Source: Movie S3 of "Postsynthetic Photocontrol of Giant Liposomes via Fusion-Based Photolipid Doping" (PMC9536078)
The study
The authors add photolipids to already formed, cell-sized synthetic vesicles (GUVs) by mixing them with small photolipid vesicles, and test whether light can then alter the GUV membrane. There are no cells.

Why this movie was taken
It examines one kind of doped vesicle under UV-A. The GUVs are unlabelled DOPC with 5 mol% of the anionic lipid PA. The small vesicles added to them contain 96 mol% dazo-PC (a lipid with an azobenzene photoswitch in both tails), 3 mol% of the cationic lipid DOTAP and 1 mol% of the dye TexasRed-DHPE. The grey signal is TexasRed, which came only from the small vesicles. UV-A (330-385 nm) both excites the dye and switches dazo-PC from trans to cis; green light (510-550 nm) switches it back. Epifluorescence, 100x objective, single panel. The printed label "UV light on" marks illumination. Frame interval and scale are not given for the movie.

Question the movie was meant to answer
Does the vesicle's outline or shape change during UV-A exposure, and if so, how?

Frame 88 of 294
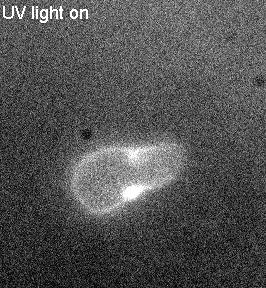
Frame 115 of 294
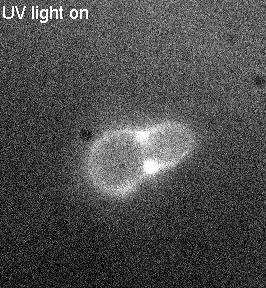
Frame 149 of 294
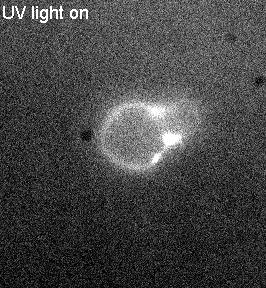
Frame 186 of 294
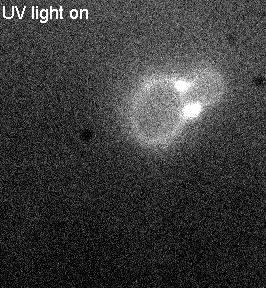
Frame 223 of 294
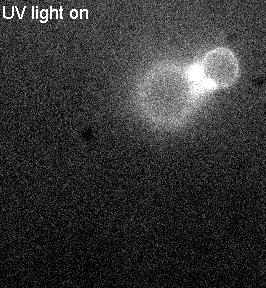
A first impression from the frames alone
The neck narrows in steps: early narrowing, a long plateau, then an abrupt collapse. Seen: by rough reading of the sheets, the deposits' spacing falls by about a quarter between frames 93 and 126. It then stays nearly constant through rocking and refocusing until about frame 193. Between about 193 and 210 it drops by roughly a third, and the signals join by 223. The bud stays in focus during the later part of the collapse. Established: in other azobenzene-lipid membranes, photoswitching under strong light is usually much faster than slow redistribution of lipid or water. Inference: a plateau followed by collapse does not look like a shape simply tracking the fraction of cis dazo-PC. It fits a metastable open neck that loses stability as a slow variable creeps past a threshold. That variable could be leaflet imbalance, lipid fed from deposits, or water loss. A short-range attraction could also pull the deposits together once they are close. The notes report the late speed-up but not the plateau and threshold form. The missing frame interval prevents any rate estimate.

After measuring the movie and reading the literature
Vesicle neck narrows faster near the end
In one filmed artificial vesicle under ultraviolet light, the neck of the forming bud narrowed slowly and then about three times faster until its two bright edge spots merged; whether it truly paused in between, and why it sped up, cannot be told from this single movie.

What cannot be tested comes first: this is one vesicle, one UV run and one focal plane. There is no replicate, dose series or 3D view, so no mechanism is shown.

Under UV-A this dazo-PC-doped vesicle turns from a dumbbell into a mother sphere with a bud. Two TexasRed deposits mark the neck. The first reader saw it narrow in steps: early fall, long plateau, abrupt collapse.

I tracked both deposits and checked the tracks by eye. Spacing rises to about 42 px at frame 87, so the early fall starts from a maximum; it reaches about 32 px by 112-126. In the supposed plateau the measures disagree. Spacing still falls by 14% (frames 112-185, fit) to 24% (126-193, end medians). Outer neck width stays almost flat, 50 to 48 px from 115 to 181, which favours a pause. From 193 to 210 spacing falls by a third with the bud in focus, and outer width and gap change alongside. Late acceleration is seen in 1 of 1 event.

The stepped form is not secure. One knee near frame 194 fits spacing slightly better than a line (BIC 419.4 against 422.1); two knees are not needed (423.8), once correlated errors are allowed for. Ordinary fits did prefer two. Focus contributes: spacing dips from 29.6 to 23.7 px when the plane jumps to the bud at 161-164. But it recovers by 166 with the bud still sharp, and a focus term does not improve BIC. Focus is therefore a caution, not a full explanation. Rolling of patchy deposits also remains open.

The threshold reading is possible but untested. Theory says when a closed neck is stable; acceleration near closure does not by itself require a threshold. Nor is it shown that switching was over: the paper's indirect UV decay is about 4 s, while dazo-PC small vesicles under weak LEDs half-switch in a minute or more. Deposit attraction is an unlikely trigger, since acceleration begins with the deposits apart. Green light re-opens the vesicle in S4; S2 closes no neck.

The source paper plots the essential event: the Fig. 3C kymograph shows roughly parallel bands until about 30 s, then merging by about 36 s. Its text reports budding, reversal and no clear link to exposure time, but no neck time course. Delayed light-driven budding with an open/closed-neck boundary is published.

Verdict: late acceleration seen once; plateau uncertain; cause undecided. Fast volumetric imaging of several vesicles at two UV doses would decide.

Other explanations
1. True metastable open neck losing stability at a threshold (the reader's reading), about 20%. For: near-flat outer width, then a drop; acceleration with the bud in focus; the kymograph's parallel bands, with UV on from about 6 s and convergence from about 30 s; a 4.2 s UV quenching decay for dazo-PC in this set-up, shorter than that delay. Against: spacing is not flat (-14 to -24%); three phases are not preferred; no test separates a threshold from smooth acceleration. The 4.2 s value is indirect and from vesicles doped without charge; dazo-PC small vesicles took about 60-260 s to half-switch under weak LEDs. Background kept falling (tau 378 frames, unreliable: negative offset and pixel clipping), so ongoing photochemistry or bleaching is not excluded.

2. Deposit attraction as main cause, about 10%. For: fall continues to contact; the authors suggest adsorbed material may help budding. Against: acceleration starts at about 26 px spacing, with the deposits visibly apart. Re-opening in green light shows only that any attraction is not permanent.

3. Rolling or tilt produces most of the late drop, about 15%. For: one plane; the deposits are patches, not a ring; the deposit line turns from about 110 to 140 degrees in frames 200-222; rolling would lower outer width too. Against: the bud keeps a constant in-focus radius of about 16.5 px from 199 to 229, and the end state in Movie S4 is a bud on a narrow waist, so closure itself is real.

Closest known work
Nearest: PMC9536078 (source, opened). Same vesicle type, very likely the same event, convergence plotted in Fig. 3C. Left as new: only the frame-by-frame measurement and the suggestion of a pause or threshold, neither established.

PMC6096984 (opened by keyword passages): GUVs with water-soluble F-azo go prolate, then bud within 4-15 s of UV; buds retract in blue or dark; morphology diagram with an open/closed-neck boundary. Same: delay, prolate then bud, closure at a boundary. Differs: azobenzene from water; no neck-width trace in the passages read.

PMC10625111 (opened by keyword passages): azo-PC GUVs bud within seconds of UV; response constants 0.3-0.5 s, attributed to vesicle mechanics. Differs: other photolipid, no deposits, no neck trace in the passages read.

PMC11187966 (opened by keyword passages): azo-PC GUVs engulf condensates in 2-9 s under UV; warns that response times need not reflect isomerisation and that focus drift affects single sections. Differs: condensate adhesion drives it.

PMC7021675 (opened by keyword passages): stability condition for closed necks. Differs: protein-driven and osmotic, no light.

PMC10784401 and PMC13108887 (theory): seen in search only, not opened.

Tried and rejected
Mask-based waist width: haze and deposit glow fill the neck. Mother circle fit and lobe separation: too noisy before frame 109. Tracker output after about 225: the second spot jumps to a mother-lobe deposit. Ordinary least-squares breakpoints favour two knees, with or without focus, which goes against my one-knee reading; I set them aside because residuals are autocorrelated (0.67-0.75) and refitted with AR(1) errors. Background decay as a photochemistry clock: unphysical offset, clipping. Mapping frames to kymograph seconds: no consistent match. Bud-focused frames only: too few between 124 and 185 to confirm or exclude a pause. Outer width and gap depth look plateau-like but were not model-tested.

